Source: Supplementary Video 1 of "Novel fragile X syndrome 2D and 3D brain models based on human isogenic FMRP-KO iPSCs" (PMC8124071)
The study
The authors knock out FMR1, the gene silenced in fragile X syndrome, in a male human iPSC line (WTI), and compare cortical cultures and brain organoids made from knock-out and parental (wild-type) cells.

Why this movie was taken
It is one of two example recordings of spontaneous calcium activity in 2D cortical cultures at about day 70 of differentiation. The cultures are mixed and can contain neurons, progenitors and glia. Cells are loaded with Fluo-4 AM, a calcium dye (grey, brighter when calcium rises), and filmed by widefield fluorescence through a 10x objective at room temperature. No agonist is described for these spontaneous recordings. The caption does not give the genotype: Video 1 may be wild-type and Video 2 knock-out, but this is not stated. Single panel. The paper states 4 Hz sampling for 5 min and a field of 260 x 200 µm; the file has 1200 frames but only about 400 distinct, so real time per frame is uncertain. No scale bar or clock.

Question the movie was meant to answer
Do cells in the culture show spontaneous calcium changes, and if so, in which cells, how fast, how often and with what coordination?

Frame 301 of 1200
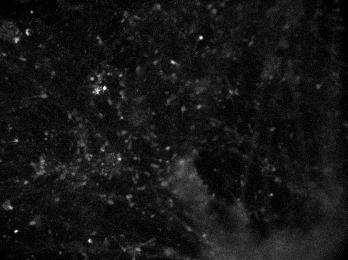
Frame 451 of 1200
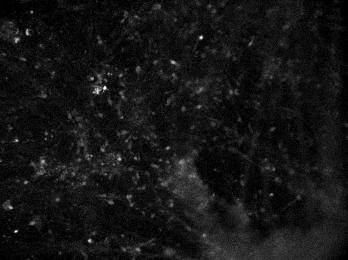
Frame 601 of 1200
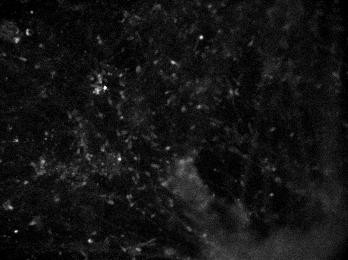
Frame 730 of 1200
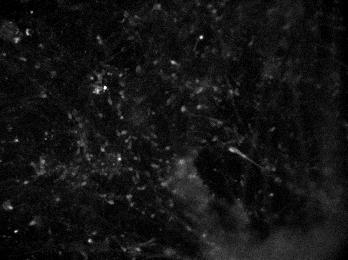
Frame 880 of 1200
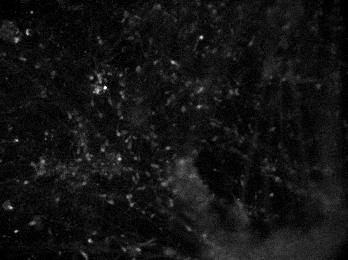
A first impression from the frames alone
One long process supports a mid-process wave that barely raises the soma and, later, a soma-end wave along the same course. Seen: at frames 327-350 the signal starts within the process, spreads both ways and raises the soma only modestly. At frames 894-918 it starts at the soma end, fills the soma strongly and then reaches the dense mass. Established: action potentials cross such a length in milliseconds, while regenerative store release takes seconds. Inference: the process can act as a semi-independent signalling compartment, and the wave weakens as it enters the soma, as expected where a thin cable meets a larger volume. A radial glia-like progenitor is plausible but unproven.

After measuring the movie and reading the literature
Same cell fibre, opposite waves, unequal cell-body response
In one cell of a human stem-cell-derived brain culture, two slow calcium waves crossed the same long process almost equally brightly, but the one that began inside that process lit the cell body only about a third as much as the one that came in from the opposite side.

What cannot be tested here comes first: no stain, store block or local stimulation exists for this cell, so its type, the calcium source and the cause of the difference below are open.

A long process runs along the edge of the dark gap in this human cortical culture to a spindle-shaped body. It carried two calcium waves. Both are real: decoded frames are distinct, drift is at most 0.1 px and the signal is not clipped.

The first wave (frame 327 on) began within the process and ran both ways. Its front slowed nearly fourfold on entering the body and ended there; beyond it the signal was 2-4% of the later wave. The second (frame 892 on) ran the other way, through the body and down the process to the dense mass. The ridges coincide within half a pixel. In the process the first wave is 0.91-0.98 of the second; in the body only 0.31-0.34, with or without background subtraction.

The first reading needs two corrections. The second wave did not start in the soma swelling but beyond it, by a side branch. And a thin fibre touching the cell carried a weak wave just before ignition; an earlier wave in the same fibre was not followed by ignition, so one of two fits and cause is not shown.

The unequal response is not a rule. It appears in 1 of 5 structures compared, and 1 of 3 with opposite-direction waves. In a second cell of this movie waves from opposite poles filled the body almost equally (0.93), and in three bright Video 2 structures body and process changed broadly together. Process-started or process-entering waves themselves are common in those examples.

The best account is one elongated cell, perhaps glial or progenitor, with slow regenerative waves and variable start sites (about 60%). The main rival, two cells in line (about 30%), gains from a brightness trough near where the first wave ended; against it, the second wave's onset crosses that point smoothly, at half-second sampling. Speed is 12-16 um/s if lens and camera set the scale, about 4 um/s with the paper's field.

The paper plots whole-cell traces sorted by rise time and describes no process waves in the passages and figures opened. Conditional process-to-soma spread is established in mouse astrocytes, and process propagation in human iPSC-derived astrocytes. What is left is a single, clear example in a human cell: a new case of a known kind.

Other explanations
(1) Two touching cells in line, border near s=53-56 (about 30%, raised after). For: event 1 ends there (2-4% beyond), event 2 starts just beyond, brightness trough at s=56. Against: event 2 onset moves smoothly through s=57 to 46 (892.5 to 898.0) with no step, at 0.5 s sampling, so a short junction delay is not excluded. Even then the same swelling is three times dimmer in event 1.
(2) Two parallel processes from different cells (about 8%). For: a thin fibre does join near s=52. Against: same ridge, similar process height, same terminal swelling; the fibre is silent during event 1 (-0.04 grey) and its own wave does not enter the long process.
(3) Bleaching, drift, saturation or background (under 2%): drift 0.1 px or less, unsaturated, ratios hold without background subtraction.
(4) The thin fibre triggered event 2: it fits once in two fibre waves (1 of 2), so not shown. The first reader's passive thin-cable-to-large-volume account is untested; it would not predict full filling in the second cell unless geometry or trigger differs.

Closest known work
Nearest: PMC11649242 (opened): mouse cortical astrocytes in vivo; signals start in the arbor and recruit the soma only above about 23% of the arbor. Same: process-first, conditional soma recruitment. Differs: sensory-evoked, branched mature mouse cells. Left as new: two spontaneous waves on one process of a human iPSC-derived cell, with opposite entry and a three-fold soma difference, n=1.
PMC11089000 (opened): hippocampal astrocytes; conditional process-to-soma spread over seconds. Differs: mainly population delay maps in behaving mice.
PMC12250119 (opened): human iPSC-derived interlaminar astrocytes, including fragile X, with calcium signals moving along long processes. Differs: mostly agonist-evoked, little spontaneous activity; no two-entry comparison in the passages read.
PMC8806189 (opened): Muller glia stalk and lateral processes as separate compartments. Differs: mouse retina, wave-driven.
PMC8706707 (opened): zebrafish radial glia spontaneous waves, mostly between cells.
PMC10278990 (abstract only): mouse astrocyte signals appear first in processes and enlarge in the soma.
Rash et al. 2016 on bidirectional activity in radial glial fibres: memory only; not found by search, tried id not in the open collection. If as remembered, it covers the two-way part.

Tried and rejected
Rejected: repeated frames, drift, saturation and background handling as causes; event 1 continuing into the side fibre; 'soma-end start' of event 2, corrected to s=56-59 beyond the swelling; a general rule that waves weaken on entering the soma.
Comparison of first/other event: second cell soma 0.93 with process 0.84; Video 2 diagonal cell soma 1.19 with process 1.10; Video 2 two-way structure, left body 0.65-0.68, middle 0.72-0.73, right body 0.71-0.72; Video 2 lower cell soma 1.02 and 1.66 with process 0.93-1.26 and 1.51-1.78. In all four, body and process change broadly together, unlike the main cell (0.31 and 0.91).
Results against my reading: process height by averaged trace is 0.91, not 0.98; brightness trough at s=56; 1 of 2 fibre waves not followed by ignition.

